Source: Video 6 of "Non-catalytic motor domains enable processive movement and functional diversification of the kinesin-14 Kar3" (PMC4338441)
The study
The authors purify full-length Kar3 motors from budding yeast and watch single molecules on microtubules in vitro. Kar3 pairs with a partner protein, Cik1 or Vik1, whose motor-like head cannot bind or hydrolyse ATP; the study asks what this partner contributes.

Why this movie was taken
It shows Kar3 paired with Vik1, imaged under the same conditions as used for Cik1–Kar3. There are no cells. Red: Vik1–Kar3 labelled with the dye TMR through a HaloTag on Kar3. Blue: taxol-stabilised microtubules from pig brain tubulin, fixed to the coverslip. Microtubule polarity is not marked. Single panel, two-colour TIRF microscopy. The assay was designed to test movement with ATP, but the caption does not give the nucleotide or its concentration. 100 frames; the caption says one every 3 s, but the printed clock runs from 0 to 198 s, which implies about 2 s per frame. Scale bar 5 µm.

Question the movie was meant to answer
How do Vik1–Kar3 motors behave on microtubules over time, and where along them is the red signal found?

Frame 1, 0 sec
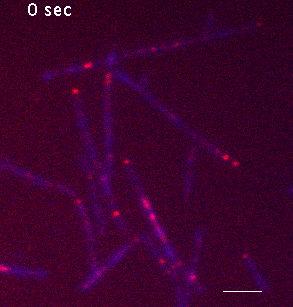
Vik1–Kar3 is a heterodimeric kinesin-14: a coiled coil joins Kar3, whose head hydrolyses ATP, to Vik1, whose motor-like head can grip a microtubule but cannot use ATP. Kinesin-14s are known to walk toward microtubule minus ends. A motor with only one catalytic head poses a puzzle, because taking many steps without falling off requires something to hold the track while Kar3 detaches and rebinds. The non-catalytic partner head could do this, and the movie tests whether the Vik1 pairing moves continuously, diffuses or simply stays bound. The taxol-stabilised microtubules neither grow nor shrink, so any change in motor position should come from motor binding, movement or release.

At time zero, TMR-labelled Kar3 is already bound, in discrete spots almost entirely on microtubules, with little elsewhere on the glass. Some motors sit along the lattice, and one central microtubule carries a dense stretch of them. Several microtubules have a spot at one tip, including the short one at lower right and the upper tip of the central one. Such one-ended enrichment would fit motors that have already walked to minus ends, but polarity is unmarked and a single frame cannot separate arrival from direct end binding. Brighter spots probably contain several motors.

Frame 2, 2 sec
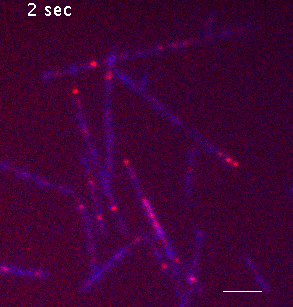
Several Vik1–Kar3 motors seem already to be travelling along their tracks, and released motors make room for new ones. On the long upper microtubule, the bright spot and probably two dimmer ones all shift the same way, toward the end that carried a tip spot at time zero. A spot on the slender lower continuation of the long vertical and left tracks moves up toward the point where they meet, and one on the long diagonal closes on the spot at its lower end. A spot just below the upper crossing stays put. Most of the steps are about 0.5–0.9 µm, roughly 0.25–0.45 µm/s by the clock. Stage drift cannot explain them, because motors on different microtubules move in different directions while the tracks stay put.

Similar steps toward occupied tips fit minus-end-directed walking better than random diffusion, though two frames cannot exclude diffusion or rebinding. Some tip spots persist, but those on the short lower-right microtubule and the far upper end vanish, by release or bleaching, so end residence can be brief. New spots elsewhere suggest fresh binding from solution.

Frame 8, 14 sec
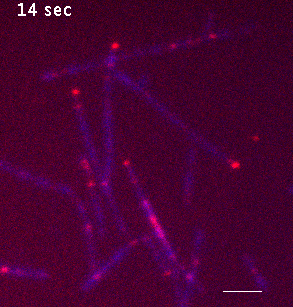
Individual Vik1–Kar3 spots now walk in one direction for several micrometres, which is hard to explain by diffusion and indicates processive movement. Over 12 s, several runs cover about 2.5–4.5 µm (roughly 0.2–0.37 µm/s) with no visible long backsteps. Motors on two neighbouring microtubules at left go opposite ways, as expected if their unmarked polarities differ. Earlier structural work treated single Kar3–Vik1 motors as non-processive (PMC3544905), so something must hold the track between Kar3's steps. Vik1's head is one candidate; the basic tail domains, which bind microtubules without ATP, are another, and spots containing several motors could stay attached cooperatively.

The brightest walker reaches the crossing on the upper microtubule, turns onto the short stretch beyond it, probably the end of the long vertical microtubule, and is at that end by 14 s. It probably contains several motors that can grip both tracks. A second motor climbs the vertical microtubule and nears the crossing behind it.

Separate spots merge at the long diagonal's lower end and remain there, directly supporting arrival and retention at what are probably minus ends.

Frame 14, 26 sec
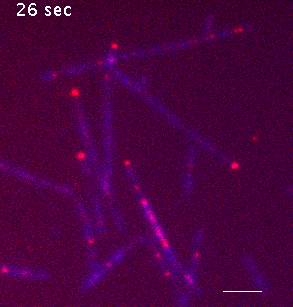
Vik1–Kar3 motors now pile up at single ends faster than they leave. On the short left microtubule, a trailing spot walks about 3.8 µm in 12 s, catches the spot ahead and fuses with it into one brighter spot at the tip. The neighbouring tip also absorbs a follower and stays bright, so these ends probably fill by delivery rather than direct binding. The spots at the long diagonal's end and on the stretch above the crossing also stay throughout, so the brief residence I noted at 2 s is not the rule.

All clear walkers on the upper microtubule still head the same way, at about 0.3–0.4 µm/s. A motor on the curved microtubule covers only 1.8 µm, possibly slowed by lattice defects or crowding. Another crosses from the lower oblique microtubule onto a neighbouring track, or follows a bend, without falling off. The central dense stretch largely persists, probably through slower movement or repeated rebinding.

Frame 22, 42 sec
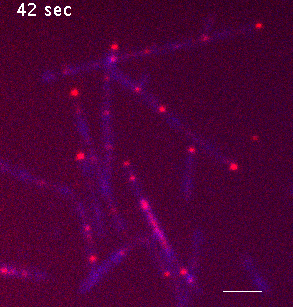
Vik1–Kar3 keeps delivering motors to single ends, and motors turn out to be moving through the central dense stretch. A spot separates from its leading edge and walks about 3.5 µm toward the occupied tip (about 0.25 µm/s), while the bright core behind shifts the same way and the rear thins. The stretch itself does not move: weaker motor signal still fills it, and its edges stay on the brighter tubulin, probably a bundle that offers more binding sites. Traffic and rebinding may therefore both maintain it. The core now reaches the place the lead spot left, where the brighter tubulin signal ends; possibly one microtubule of the bundle stops there and motors pause at its end.

The leading motor on the upper microtubule reaches its far end by 32–34 s and stays. Another walks to the upper tip of the short vertical microtubule and stops. On the long diagonal, two motors appear abruptly away from its ends at 34 and 38 s and walk toward the loaded lower end at about 0.13 and 0.3 µm/s, direct evidence of landing on the lattice and then walking. The walker on the curved track remains slow (about 0.14 µm/s), yet a follower moves faster, so local crowding or track defects do not fully explain its pace.

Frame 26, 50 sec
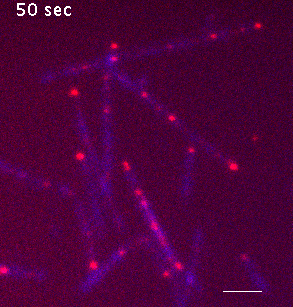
Vik1–Kar3 motors on the central microtubule now pass through a bottleneck one after another. A second spot leaves the place where the brighter tubulin signal ends, while another stays behind, which supports pausing there rather than permanent trapping. The previous leader covers about 1.5 µm and closes on the occupied tip, so that end is still filling.

Speeds differ even on one track. On the upper microtubule a dim motor walks 3 µm (about 0.38 µm/s), while a brighter spot ahead makes 1.2 µm (about 0.15 µm/s). On the curved microtubule, followers appear to catch the slow leader, leaving one brighter spot. Motors sharing a spot may hinder one another, but the brighter of two walkers on the long diagonal is the faster, so motor number alone does not explain speed.

At the short lower-right microtubule's upper end, a motor appears at 46 s and stays, with no visible approach. Direct binding at or near the end therefore probably adds to delivery by walking.

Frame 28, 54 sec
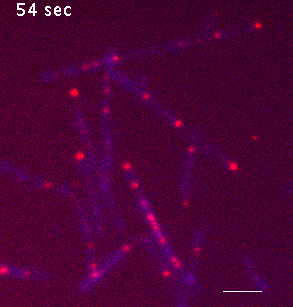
Vik1–Kar3's hold on microtubule ends proves reversible. The bright group at the end above the crossing, resident since about 14 s, is still present at 52 s and gone by 54 s. Such an abrupt loss fits joint release, perhaps of an aggregate, or loss of that microtubule end from the imaging field, better than gradual bleaching of several dyes. The motor on the short lower-right microtubule also disappears, after roughly 4 s, so residence varies widely.

Motors sharing a spot can also separate. On the curved microtubule, part of the bright spot moves about 1.2 µm (0.3 µm/s) onto or toward the oblique microtubule, leaving a companion behind. The merger I described was therefore temporary, and contact with the crossing track may have delayed the leader.

Delivery continues elsewhere: on the central microtubule the two tip spots fuse, the next walker closes in, and one motor still waits at the bottleneck. A dim spot appears at the short vertical microtubule's unoccupied lower end, probably fresh binding there.

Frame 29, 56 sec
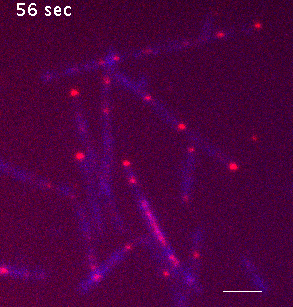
The dim Vik1–Kar3 spot that appeared at the unoccupied lower end of the short vertical microtubule now walks up the track, about 0.75 µm (0.37 µm/s) toward the occupied upper tip. This supports fresh binding at 54 s, and suggests that motors can land at one end, probably the plus end, but do not stay there.

On the central microtubule, the follower covers about 0.7 µm and the tip group shifts about 0.35 µm outward, so that group had not fully reached its stopping point. Behind them, the dense stretch spreads forward to the bottleneck, where a motor still waits. Its bright core becomes more even, consistent with motors advancing at different speeds, although individual ones cannot be resolved.

Speed still varies along one track: on the long diagonal the leading, brighter walker moves about 0.3 µm/s and the one behind less than half that. The groups at the two left tips and the diagonal's lower end stay put.

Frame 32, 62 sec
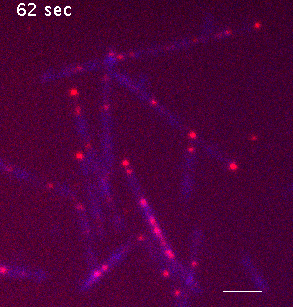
Vik1–Kar3 motors exchange tracks at the upper crossing. A motor that climbed the long vertical microtubule and sat at the crossing for about 40 s leaves along the upper microtubule from 58 s. Another arrives along the upper microtubule, reaches the crossing at about 58–60 s and turns onto the stretch vacated at 54 s, which favours release of the earlier group over loss of that end. Motors can therefore switch tracks in both directions, and one can hold there before moving on.

Traffic stays directional as the dense central stretch resolves into separate spots. Motors spreading out at different speeds could explain this, although release may also thin the stretch. The rearmost clear spot walks about 1.1 µm, and signal brightens at the bottleneck without an obvious exit. Ahead, the follower covers 1.2 µm and almost reaches the stationary tip group.

Signal from the curved microtubule meets the resident spot on the oblique one, then a spot separates along the oblique track. A dim motor passes the lower of the two loaded left tips at about 0.6 µm/s, so it is probably on a neighbouring microtubule. The walker on the short vertical microtubule is lost before visibly reaching the upper tip, so my 56 s inference of landing and continued walking rests on one step.

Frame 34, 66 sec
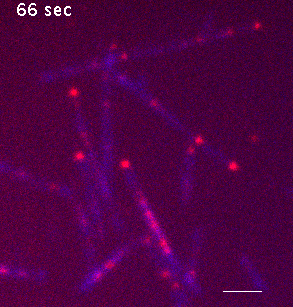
Vik1–Kar3 completes another delivery: on the central microtubule, the follower closes the last micrometre and fuses with the stationary tip group within 4 s. Behind it, signal at the bottleneck dims and smears forward, probably as motors start to leave, though this frame is slightly softer. The rearmost group also advances, so the dense stretch is still feeding the tip.

The stretch above the upper crossing is being reloaded by walking. A motor leaves the crossing and covers about 1.1 µm outward, strengthening the view that the earlier group let go rather than the end disappearing.

Speed still varies along single tracks. On the curved microtubule two motors move about 0.45 µm/s while one between them makes under 0.1 µm/s. On the long diagonal the leader walks 1 µm past a motor-occupied tip without stopping, while the one behind barely moves.

The dim motor that passed the lower left tip keeps walking toward the upper one, confirming that it follows a separate track.

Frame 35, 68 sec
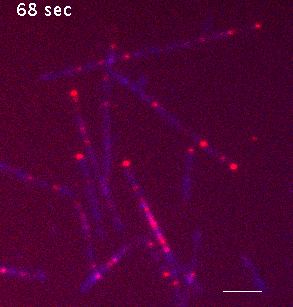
Vik1–Kar3's bottleneck on the central microtubule is releasing motors again. The forward smear at 66 s resolves into a discrete motor about 2 µm beyond the bottleneck, heading for the loaded tip. Signal at the front edge of the bottleneck at 64 s would reach this point at about 0.4 µm/s, which supports my reading that motors pause there temporarily, though the 66 s frame is too blurred to link them with certainty. Behind it, several spots resolve in the dense stretch, partly because this frame is sharper, so the apparent fragmentation may not be new.

On the long diagonal, the brighter leader covers about 0.7 µm (0.35 µm/s) toward the lower end and leaves the motor on the neighbouring short microtubule's tip behind. The follower makes only about 0.2 µm. A dim spot appears ahead of the leader, probably a fresh lattice landing, so this end may be fed both by long runs and by motors that bind nearby.

Above the upper crossing, the newly delivered motor holds its position, consistent with arrival at the end. The main tip groups also stay put.

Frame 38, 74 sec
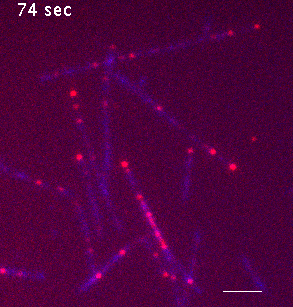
Vik1–Kar3 shows a stop-and-go cycle around the central bottleneck. The motor released by 68 s walks steadily for about 2.4 µm (0.4 µm/s) and is now within 1 µm of the loaded tip. Behind it, another covers about 1.6 µm in 4 s, passes the place where the brighter tubulin signal ends, then makes only about 0.3 µm in the last 2 s, so it slows just beyond that place rather than in the dense stretch. The rearmost spot creeps at about 0.1 µm/s, so slow motors probably help keep the stretch dense.

At the upper crossing, a dim motor goes straight across and stays on its track, whereas the brightest walker turned there; a crossing evidently does not dictate the route. Two walkers each approach the upper left tip by about 3 µm (0.5 µm/s).

On the long diagonal, the leader keeps closing on the lower end. The dim spot that landed ahead of it shifts about 0.7 µm by 70 s, to the edge of the end group, and is no longer separate at 72 s. It most likely walked in and fused, which supports nearby landings as a second supply to this end.

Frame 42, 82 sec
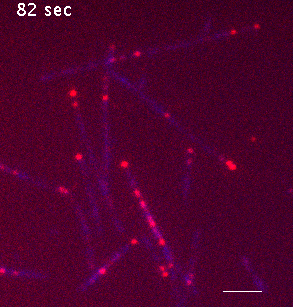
Vik1–Kar3 keeps loading single ends, but motors are now held up around the central bottleneck. The follower beyond it reaches the tip group by 76 s, while the next motor, already just past the bottleneck, only creeps (about 0.65 µm in 8 s). Behind it, a spot covers about 1.5 µm in 4 s, then nearly stops at the bottleneck itself, where the brighter tubulin ends, about 1.6 µm short of the motor in front. That gap is too wide for the two visible spots to be touching, so the second motor is more likely held by the site, perhaps the end of a shorter bundled microtubule, than queued behind the first. The rearmost spot also creeps, so a gap opens ahead of it.

On the short microtubule beside the diagonal's end, a motor appears mid-lattice at 76 s and walks 1.4 µm toward the occupied tip, better evidence that lattice landings can feed ends. The long diagonal's leader walks 2.7 µm (0.34 µm/s) and touches its end group.

Below the dense stretch, two motors move opposite ways, one joining the central traffic and the other nearing a stationary spot, suggesting antiparallel neighbouring tracks.

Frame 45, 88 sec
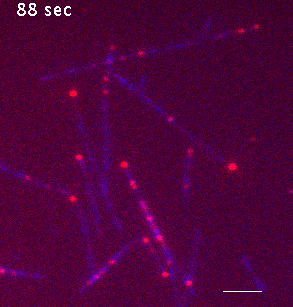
Vik1–Kar3 completes several deliveries while the central hold-up only partly clears. The leader on the long diagonal fuses with its end group by 84 s, and a follower joins the upper left tip by 86 s. On the central microtubule, the motor that was creeping just beyond the bottleneck speeds up and covers about 1.3 µm in 6 s. The motor signal stopped at the bottleneck dims but barely advances, even as the gap ahead widens to about 3 µm. That argues against a queue behind the front motor and favours the site itself, such as the end of a bundled microtubule or a lattice defect. Motors farther back still creep at about 0.1 µm/s.

On the short vertical microtubule, a dim motor appears near the unoccupied lower end at 84 s and walks about 1 µm upward by 88 s, firmer support for the landing-and-walking I inferred at 56 s.

A spot on the oblique microtubule walks on at about 0.3 µm/s while motor signal appears behind it. The motor ahead rounds the bend into the dimmer limb at an unchanged pace, so the two limbs are probably one bent microtubule, although a smooth transfer to an aligned neighbour is possible.

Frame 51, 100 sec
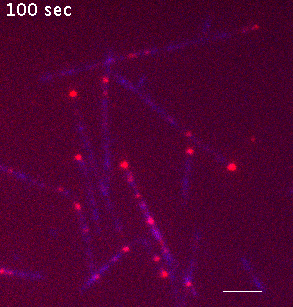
Vik1–Kar3 clears much of its central jam, helped by motors near the rear speeding up. The bright rear spot goes from about 0.13 to 0.25 µm/s and covers 2.4 µm, so its creeping was not a fixed property of the motor. Ahead, a pair separates: one motor reaches the tip by 96 s at about 0.3 µm/s, while its slower companion is caught by a follower emerging from the bottleneck.

The curved microtubule repeats this. One motor leaves a shared spot and walks about 4.1 µm (0.36 µm/s), while the slow remainder (about 0.1 µm/s) is joined from behind. Sharing a spot therefore does not bind motors together permanently.

The motor that rounded the bend of the oblique microtubule walks another 2.8 µm, against the central traffic, toward the stationary spot, so this limb runs antiparallel to the central microtubule. On the short vertical microtubule, the motor that landed at mid-lattice joins the tip by about 90 s; the one that landed near the lower end is lost from clear view after 90 s, so its arrival is uncertain. Above the upper crossing, the reloaded end empties again after 94 s, so retention there is repeatedly temporary.

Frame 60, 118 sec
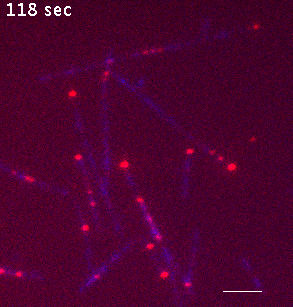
Vik1–Kar3 motors now show how a slow group can hold up a faster one. On the curved microtubule, a follower walks about 4.4 µm in 12 s (0.36 µm/s), catches the slow spot and fuses with it by 114 s. The combined spot continues at the slow spot's earlier pace, about 0.16 µm/s. The newcomer probably becomes blocked or linked, since extra motors do not speed up the group.

The motor that rounded the oblique microtubule's bend fuses with the stationary spot by 108 s, and the next follows the same route, so that spot probably marks a minus end. On the short left microtubule, a motor appears near the unoccupied end at 104 s and walks about 3.5 µm toward the loaded tip, passing the curved track's motors in the opposite direction.

Two leading central motors reach the tip by 112 s. The bright spot behind enters the bottleneck, slowing slightly to 0.15 µm/s, with no visible motor left beyond it. On the upper microtubule, clustered motors make only about 0.1 µm/s, so slow traffic is not unique to the bottleneck.

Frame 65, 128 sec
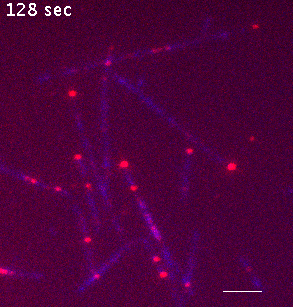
Vik1–Kar3 keeps walking to single ends, but not every run gets there. On the long diagonal, two walkers cover the last 1.8 and 3 µm at roughly 0.35 µm/s and fuse with the end group by 126 s. On the short left microtubule, the leading of two walkers disappears by 122 s, over 3 µm from the loaded tip, so it probably released or bleached; the other continues, slowing to about 0.15–0.2 µm/s.

The bright central spot leaves the bottleneck at a steady 0.17 µm/s without stopping, so that site delays some motors but not all. On the far-left part of the curved track, a shared spot splits: one motor walks 3.8 µm (0.38 µm/s) while the remainder makes only about 0.1 µm/s. The fused group ahead holds about 0.15 µm/s.

Near the upper crossing, a motor slows to about 0.1 µm/s, perhaps from contact with both microtubules. Signal reappears on the stretch above, by landing or an unresolved walk. Another dim motor appears near the short vertical microtubule's unoccupied end and steps about 1 µm upward, again suggesting landing followed by walking.

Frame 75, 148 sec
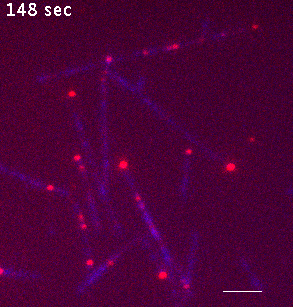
Vik1–Kar3 shows that a long-held motor can restart. Where the curved microtubule meets the oblique one, motor signal has stayed in place since about 84 s; from 138 s a motor walks about 2.4 µm along the oblique track in 10 s (0.24 µm/s) and leaves the place nearly empty. The curved microtubule's tubulin shows no continuation past this point, so motors were probably held at its end and then stepped onto the neighbour; contact with both tracks could also hold them.

Slow groups keep delivering too. The bright central spot walks its last 3.2 µm at about 0.17 µm/s and fuses with the tip group, while the stretch behind thins as motors leave faster than they are replaced. Another motor fuses with the stationary spot below, strengthening its identification as a minus end. On the short lower-right microtubule, by contrast, a motor walks about 2.4 µm to the upper end by 136 s and is gone at 138 s, so arrival does not guarantee retention.

At far left, dim motors separate ahead of the shared spot, which creeps at 0.11 µm/s. An already separate motor rounds onto the steeper part of the curved track at about 0.3 µm/s, gaining on the slow fused group. The walker nearing the loaded left tip slows to 0.1 µm/s, while a faster one on the neighbouring track vanishes by 148 s, short of its end, by release or bleaching.

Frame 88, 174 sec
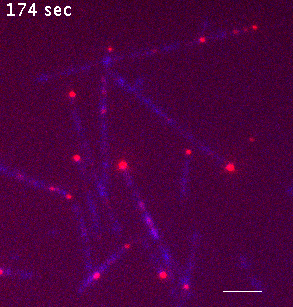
Vik1–Kar3 motors stop where the curved microtubule reaches the oblique one, then gather followers. The fused group creeps at about 0.1 µm/s to this junction and halts there from about 164–166 s. A follower walks some 6.5 µm (about 0.25 µm/s overall) and joins it by 174 s. The curved microtubule appears to end here, so end retention can explain the halt as well as contact with both tracks can.

The upper crossing resolves differently: its motors leave outward, and by about 170 s the twice-emptied end is occupied again. That shows delivery by walking, not only landing.

On the upper microtubule, the slow cluster spreads into a row of separate spots by 156 s, then some reconverge into one by 166 s, so these associations are transient. Elsewhere, a central motor walks the last 4.5 µm or so at about 0.4 µm/s and fuses with the tip by 160 s. The creeping walker and a later one both reach the lower left tip by 166 s. At far left, a motor appears behind the slow one at 168 s, probably a lattice landing.

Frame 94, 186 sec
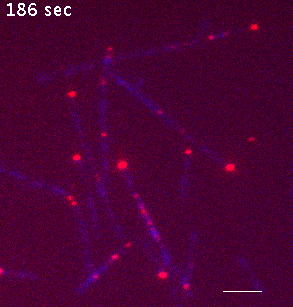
Vik1–Kar3 motors leave two holding sites, and one arrival completes. At the curved–oblique junction, the group stalled since 166 s splits by 176 s: one motor walks about 3.3 µm up the oblique track (roughly 0.28 µm/s) while a dimmer remainder stays. Its restart so soon after the follower joined could mean that motor passed through or freed another, but the shared spot hides which. At the central bottleneck, the front motor sits still until about 182 s, then covers roughly 1.5 µm in 4 s, with the spots behind also advancing.

On the upper microtubule, the leading motors fuse into one brighter end spot by 182 s. The bright cluster still makes only 0.1 µm/s, though a dim motor separates ahead of it.

At far left, a follower closes on the slow leader to under 1 µm but has not fused. Motors appear mid-lattice on the long diagonal at 180 s, walking on from there, and on the long vertical microtubule at 186 s, so landing still replenishes the traffic.

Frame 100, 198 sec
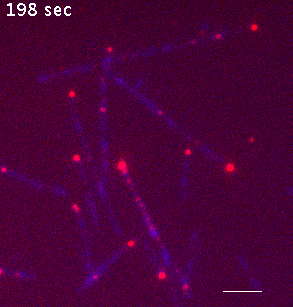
Vik1–Kar3 ends the movie still walking one way along each track and loading single ends. Three central motors advance in convoy at about 0.28–0.36 µm/s, and the first reaches the edge of the tip group by 198 s. The two behind it cross the bottleneck without stopping, so that site delays some motors and is not a fixed barrier.

At far left, the follower fuses with the slow leader by 192 s, and the pair makes only about 0.05 µm/s. On the oblique track, a walker covers roughly 2.4 µm and by 194 s joins a motor nearly stalled before the bend, close to where the brighter tubulin fades; earlier motors passed this place without pausing, and the pair creeps on. The motor on the long vertical microtubule walks 3.2 µm, whereas one on the long diagonal stays put.

Overall, Vik1–Kar3 makes long, directional runs. Vik1's head may grip the track between Kar3's steps, but structural work has Vik1 rotating with the stalk during the powerstroke rather than staying bound (PMC3544905), so the microtubule-binding tails or several motors per spot could also hold it. With polarity unmarked and motor number per spot unknown, minus-end direction and single-molecule processivity remain inferences here.

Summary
Kar3 is the ATP-hydrolysing half of this kinesin-14; Vik1 adds a non-catalytic head. At 0 s, motors already sat along microtubules and at some single ends. By 14 s, several had walked micrometres one way, commonly at 0.2–0.4 µm/s, with no visible long backsteps. Motors landed mid-lattice (34–38, 76 s), walked to one end and fused with motors held there (26, 66, 84, 160 s). The central tip group is at least twice as bright at 198 s as at 0 s and the long diagonal's about four times, gained mostly by 32 s before its display saturates. The upper left tip barely changes despite deliveries, so loss or bleaching can balance arrival. The end above the upper crossing emptied at 54 s, reloaded by 66 s, emptied again after 94 s and was occupied by about 170 s. Traffic was uneven. Motors slowed or stopped where the central microtubule's brighter tubulin ends (74–88 s), then cleared; slow groups caught followers (114 s), and motors were held at crossings and junctions before moving on (58–62, 138, 174–186 s).

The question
Vik1–Kar3 spots move directionally over several micrometres and collect at one end of many microtubules, with others spread along the lattice and few on bare glass. The movie answers both parts of the question clearly at the level of spots: 2–14 s show the runs, 26, 66 and 84 s show walkers fusing with end groups, and 0 versus 198 s shows accumulation. It only partly supports minus-end direction, because polarity is unmarked, and single-molecule processivity, because many spots probably hold several motors. It cannot show that Vik1's head causes the long runs, since Kar3 without that head is absent here; the paper's companion movie of Kar3 paired with Cik1 lacking its head is captioned as non-directional, which supports the idea for Cik1 only. Directed spots move at a median of about 0.24 µm/s by the printed clock, which fits the roughly 14 µm/min reported for Kar3–Vik1 (cited in PMC10281266) and favours 2 s frames; 3 s frames would make speeds one-third lower. Measured the same way, Cik1–Kar3 in the paper's first movie moves at about 0.09 µm/s, so the Vik1 pairing is clearly faster.

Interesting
1. Vik1–Kar3 stays at ends for very different times: one group left abruptly at 54 s, and one walker was gone within 2 s of reaching an end (136–138 s). End-bound motors may hold one another and release together. The losses are clear, but joint release is uncertain; a spot off the tracks persists with little dimming from about 8 to 198 s, so bleaching need not be rapid. Calibrated single-dye brightness and lower motor concentrations would test this.

2. Slow groups capture faster motors without speeding up (114–118 s), yet groups also split (100 s). Motors may block or briefly link to one another. Capture is clear; the mechanism is a guess. Two-colour motor mixtures, with step-bleaching to count motors, would separate the two.

3. Motors stop where microtubules meet, then continue or change track (58–62, 138, 174–186 s). They may grip both microtubules, perhaps through the tails, which bind microtubules without ATP (PMC3544905) and could assist crosslinking in spindles. At the curved–oblique junction the curved microtubule seems to end, so ordinary end retention followed by a step onto the neighbour is equally possible. I am confident of the stops and unsure of the bridging. Tail-deleted motors on crossed, polarity-marked microtubules would test it.

